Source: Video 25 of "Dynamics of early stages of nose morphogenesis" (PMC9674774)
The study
The author films living chicken embryos by time-lapse microscopy to study how the nasal pit and neighbouring face structures form, and measures tissue movement by particle imaging velocimetry. Embryos are imaged in white light with ordinary microscopes, using a double slit to enhance contrast. There is no staining or fluorescence, so grey levels report only optical contrast, not a marker. No genetic or drug treatment is described.

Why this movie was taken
It appears to belong to a group of close-up movies following the surface ectoderm and the tissue beneath it around eye and nose formation. The paper cites Video 25 for both the nasal area and the ocular area before lens formation, so the exact region is unsure. Single panel; scale bar 40 µm. A black circle is drawn in the first frame; its meaning is not stated. Exact stage, frame interval and duration are not known.

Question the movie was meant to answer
How, if at all, do the surface ectoderm and the tissue underneath move over time, in plane and in depth?

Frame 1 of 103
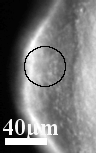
The surface ectoderm of a living chick embryo's head bulges outward here as a blunt profile, with a bright rim where light grazes or scatters at the tissue edge. The site is probably the forming lens: a lower-magnification film from the same study, labelled with the forming lens, eye stalk and brain vesicles, shows the same blunt bump, grey body and dark seam in front of the eye vesicle. In chick embryos generally, this ectoderm thickens into a placode of tall cells that later bends inward, with lens invagination starting around Hamburger-Hamilton stage 14 [PMC4736041].

Fine, bright grains, probably cell outlines or refractile cell contents, fill a grey zone roughly 40–50 µm deep behind the rim. This zone, the tissue just beneath the surface, is probably the body of the placode itself rather than separate mesenchyme. A darker seam then divides it from brighter inner tissue, probably the wall of the optic vesicle. Because there is no stain, none of these identities is proven. The contour is convex, with a flattened front and no pit, so any inward folding has not visibly begun.

The movie can test whether the ectoderm and deeper tissue travel together, slide past each other or move in depth. The circle, about one scale bar across, spans the rim and subjacent grains; one still cannot show motion.

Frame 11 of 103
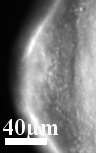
The surface ectoderm changes how it meets the light, while the tissue beneath barely moves. The first four frames repeat one still, and the bright rim then stays continuous over the flattened front until frame 9. At frame 10, in a single step, it dims there and survives only on the two flanks, with one flank ending sharply at the shoulder. A broad pale zone with a faint, darker rounded patch lies behind the front by frame 11.

The ectoderm may be tilting or dipping locally in depth, as an early depression would. So abrupt a step fits a refocus at least as well. A general change in lighting is less likely, because the inner tissue keeps its brightness. The outer contour stays convex, so invagination is not shown.

The deeper grains become sharper, but the most recognisable cluster stays within a few micrometres of its starting place, and the dark seam holds its position. The deeper tissue therefore shows no large in-plane flow so far. A fading rim over nearly stationary grains could mean that the surface moves separately in depth, but a persistent shape change is needed to establish that.

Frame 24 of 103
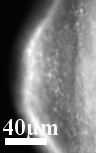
The surface ectoderm regains a continuous bright edge across its flattened front, so the loss seen earlier did not develop into a lasting dip. The front brightens and the rounded dark patch fades within the first few frames. The pale zone then narrows more slowly into a band along the rim. The sheet may have tilted or relaxed slightly in depth, but a drifting focal plane would give the same sequence. The contour remains convex with no pit, which weakens the earlier suggestion of an early depression.

The tissue beneath behaves as a nearly coherent layer. The brightest grain and a small neighbour deeper in the tissue stay recognisable throughout and move only about 1–2 µm, while fainter grains appear and disappear around them, probably as they cross the focal plane. The dark seam also holds its place. Deeper tissue therefore shows no large in-plane flow, and sliding between it and the ectoderm remains undemonstrated, since the rim offers few landmarks that can be followed along the sheet.

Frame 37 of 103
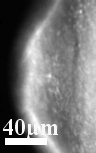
The subsurface tissue holds its place in the plane while its visible contents change, which points to slow movement in depth or a drifting focus rather than flow along the layer. One grain just behind the front brightens and sharpens by about frame 31, then stays compact, moving only about 1 µm. Over the same period many of its neighbours fade into a finer, streaky texture. The grain could be a refractile cell or vesicle rising into focus, or one whose own contents changed. A faint streak between it and the rim may be a cell process or merely scattered light.

The ectoderm's bright edge over the front gradually dims and blends into the pale band behind it, while the outer contour stays convex. The sheet may be tilting slightly, but no pit forms. The deeper bright grain and the dark seam also stay within about 1–2 µm of their earlier positions, so the layers still show no measurable sliding.

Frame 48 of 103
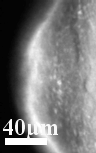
The tissue just beneath the ectoderm changes mainly in depth, with a small inward component. The conspicuous grain behind the front does not travel to the new bright spot. It fades by about frame 43 while a deeper neighbour, already faintly visible, brightens and persists. Several grains here shift roughly 2–4 µm inward, starting near frame 39 with the largest step at frame 43, then nearly stop. The long-lived deep grain moves only about 1 µm.

The ectoderm's bright front also recedes gradually by about 2–3 µm and its lower shoulder becomes rounder. This is the first hint that surface and subjacent tissue shift together relative to deeper tissue, perhaps by slight local compression or tilt. The outer contour remains convex, without a pit.

Between about frames 41 and 43 a dark notch beside a rounded bright mass appears in the inner tissue and part of the seam fades. The layers do not change as one: the notch comes first, the grains jump at frame 43, and the rim recedes smoothly. A single refocus explains this poorly, although tissue crossing the focal plane probably contributes, so actual displacement remains tentative.

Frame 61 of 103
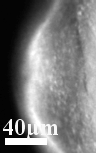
The grains just beneath the ectoderm now shift toward the surface, reversing the earlier inward step, while the ectoderm's bright ridge keeps moving inward. The bright grain behind the front and its nearest neighbours move about 3–4 µm outward, with the largest step between frames 52 and 55 and slower drift afterwards. A streak slightly farther along the layer and the long-lived deep grain stay within about 1 µm, so this is not a rigid shift of the whole field. The bright grain becomes double-lobed and dims as it moves, so part of its displacement may be one refractile body leaving focus as another enters.

Over the same frames the ridge shifts a further 1–2 µm inward over the part of the front nearer the deep grain. Surface and grains thus move in opposite directions, which weakens simple compression of the whole layer. A slow hollowing or tilt of the surface could do this, but the outermost contour stays convex and no pit is visible.

Deeper, the dark seam bends inward by about 2–3 µm in its part nearer the deep grain and lengthens into a nearly continuous oblique line. The notch narrows and aligns with it as the rounded mass flattens. The notch was therefore probably part of the same tissue boundary, seen at a different depth, rather than a new indentation.

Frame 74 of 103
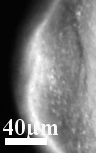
The surface ectoderm now changes the line along which it scatters light, with little real travel, while the tissue beneath it stays put. On the flank nearer the long-lived deep grain, the front carries two crests about 4 µm apart. The outer crest fades from about frame 64 and the inner one becomes the brighter by frame 67. The ridge therefore looks as if it steps inward and turns oblique, with a dim margin outside it. Along the rest of the front the ridge shifts by only about 1 µm or less. Part of the sheet may be tilting or hollowing, so that its steepest slope lies deeper, but a small change of focal plane could also favour the inner crest. The outer contour is still convex. A margin lying outside the plane of focus could keep that profile even over a shallow dip.

The grains just behind the front keep their outward-shifted positions to within about 1–2 µm, with no return. They blur around frame 65 and sharpen again, and one faint grain gradually brightens, so they are probably still moving slightly through the focal plane.

The deep grain and most of the seam also hold, though a pale strip beside the seam becomes more distinct, perhaps a thin layer coming into focus.

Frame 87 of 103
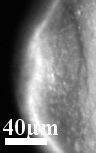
The surface ectoderm keeps the local change in slope it acquired earlier and accentuates it. Around frame 81 a compact patch of the ridge brightens on the half nearer the long-lived deep grain, then stays bright in place, with a dim margin outside it. The ridge now bows slightly inward there rather than running simply oblique. Its persistence makes a real tilt or very shallow dip of the sheet more plausible, but the outermost contour remains convex, and a slow focus drift could also produce it.

The tissue just beneath does not follow in the plane. The bright grain and its close neighbours stay within about 1 µm, though the grain changes between single, double and elongated forms. Many grains farther along the layer fade from about frame 81, so this tissue probably shifts slightly in depth.

Deeper, the seam holds its course. Dark lines now border the pale strip on both sides, which supports a thin layer or matrix-filled space between two tissue surfaces, though its identity is unproven.

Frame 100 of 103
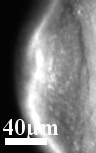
The surface ectoderm hollows slightly further before the view changes abruptly. By frame 97 the outer margin of the front nearer the long-lived deep grain recedes by about 1.5–2 µm and the inward-bowed ridge by about 1 µm, so the bow is kept and a little deepened. Between frames 99 and 100 the ridge suddenly brightens into a longer, thicker band, the other half of the front brightens too, and the tissue beneath and the inner tissue change in the same step. A refocus or lighting change is the likeliest cause of that step. The ridge's slow inward shift preceded it and fits a stable tilt or very shallow dip. The outermost contour remains convex and no open pit is visible.

Beneath the surface, the tissue again seems to change in depth rather than flow. The formerly bright grain fades by about frame 93, while other grains a few micrometres along the layer sharpen from frame 96. These look like replacements rather than one travelling body, because a neighbouring grain stays bright near its place.

The deep grain and most of the seam also hold, and the pale strip stays bordered by dark lines. Sustained sliding between layers remains undemonstrated.

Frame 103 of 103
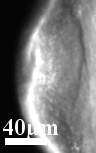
The tissue layers are seen more sharply, probably at a new depth, rather than rearranged. Between frames 100 and 101 the ectoderm's edge, the subjacent grains and the deep seam all change together, completing the step that began at frame 100, then hold nearly steady to the end. So abrupt a change across layers most likely reflects a refocus, though a sudden shift of the embryo could do the same. The inward-bowed ridge near its deepest part and the adjacent seam move by only about 1 µm across it, so their earlier inward shift is not undone by the new focus.

At this level the ectoderm's bright edge forks at the shoulder nearer the long-lived deep grain. One short limb follows the convex outer contour, while the other continues along the inward-bowed ridge, with a dark gap between them. This is probably the lip and inner slope of a shallow lens pit. The labelled companion film of a forming lens, possibly of the same eye, shows a closely similar fork at the same shoulder, which then deepens into a pit. Here the deepening itself is not filmed, so invagination is probable but unproven.

The distinct grains give way to a finer granular patch, but the deep grain, though dimmer, keeps its place. The seam sharpens and splits into two dark lines, so the pale strip now appears as a wedge, probably where the inner face of the placode curves away from the optic vesicle. The movie ends without demonstrated sustained sliding between layers.

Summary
The surface ectoderm of the chick head appears here as a thick bump that is probably the lens placode, with the optic vesicle behind the dark seam. A labelled companion film of the forming lens shows the same arrangement. Lens placodes are known to form from tall cells that constrict at their outer ends and bend inward [PMC4302924]. In this unstained movie the sheet begins as a convex, flattened front (frame 1). Its bright edge fades in one step at frame 10 and recovers by frame 24, without a lasting dip. Subsurface grains mostly stay in place, with small steps inward (frames 39–43) and outward (about 52–55).

From about frame 24 to frame 97 the bright ridge shifts inward in small increments, most over the half nearer the deep grain, where it bows. The brightest crest on that flank switches to an inner line at frames 64–67. After an abrupt change across all layers at frames 99–101, probably a refocus, the edge forks and the deep seam splits around a wedge. A shallow early lens pit is probable, but an outer convex contour remains and no open pit is seen to form. The frame interval is unknown, so there are no rates.

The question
The movie answers partly. In the plane, the deeper tissue shows no large sustained flow. The long-lived deep grain drifts only about 2–4 µm overall, and grains nearer the front reverse direction (frames 43–61). The ridge moves about 7–8 µm inward over the bowed part of the front by frame 97, and the outer margin about 4 µm, without a matching lasting inward shift of the grains. This gradual difference is the best evidence that surface and interior behave differently; the apparent jump at frames 64–67 is a switch between two crests. It does not establish sliding along the sheet. Near the deep grain, the granular zone and inner tissue drift alike, by about 3–4 µm along the layer.

In depth, grains fade and replace one another, and the late fork fits a dip (frames 87–103). Focus changes explain part of this, so movement in depth is suggested, not measured. The ridge near its deepest part and the adjacent seam moved only about 1 µm in the probable refocus, which makes focus alone a weak explanation for their longer inward shift.

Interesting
1. The seam, nearly stable within most intervals, lies roughly 8 µm deeper midway along its length by the end (frames 1, 61, 103). The ridge shifts by a similar amount, leaving the zone between them near 40–45 µm thick. The two faces of the placode may bow inward together. Confidence is low to moderate, because different focal planes could meet the seam at different places. Repeated z-stacks with membrane labelling would test it.

2. The grey zone tapers toward one flank (frame 103) and matches the body labelled as forming lens in the companion film. It is probably a placode of tall cells, making the seam its boundary with the optic vesicle. Confidence is moderate to high. Sections stained for laminin, E-cadherin and Pax6, with a lens marker such as L-Maf or delta-crystallin, would settle it; Pax6 alone would not separate lens from nasal placode.

3. The pale wedge between dark lines (frames 87–103) could be matrix or mesenchyme where the placode's inner face leaves the optic vesicle. In lens development generally, matrix accumulates between these tissues, and in mouse, contractile filopodia tether them and help set pit curvature [PMC4302924]. I am moderately sure of a boundary and unsure of its contents. Fibronectin and laminin staining, F-actin imaging, or electron microscopy could identify it.

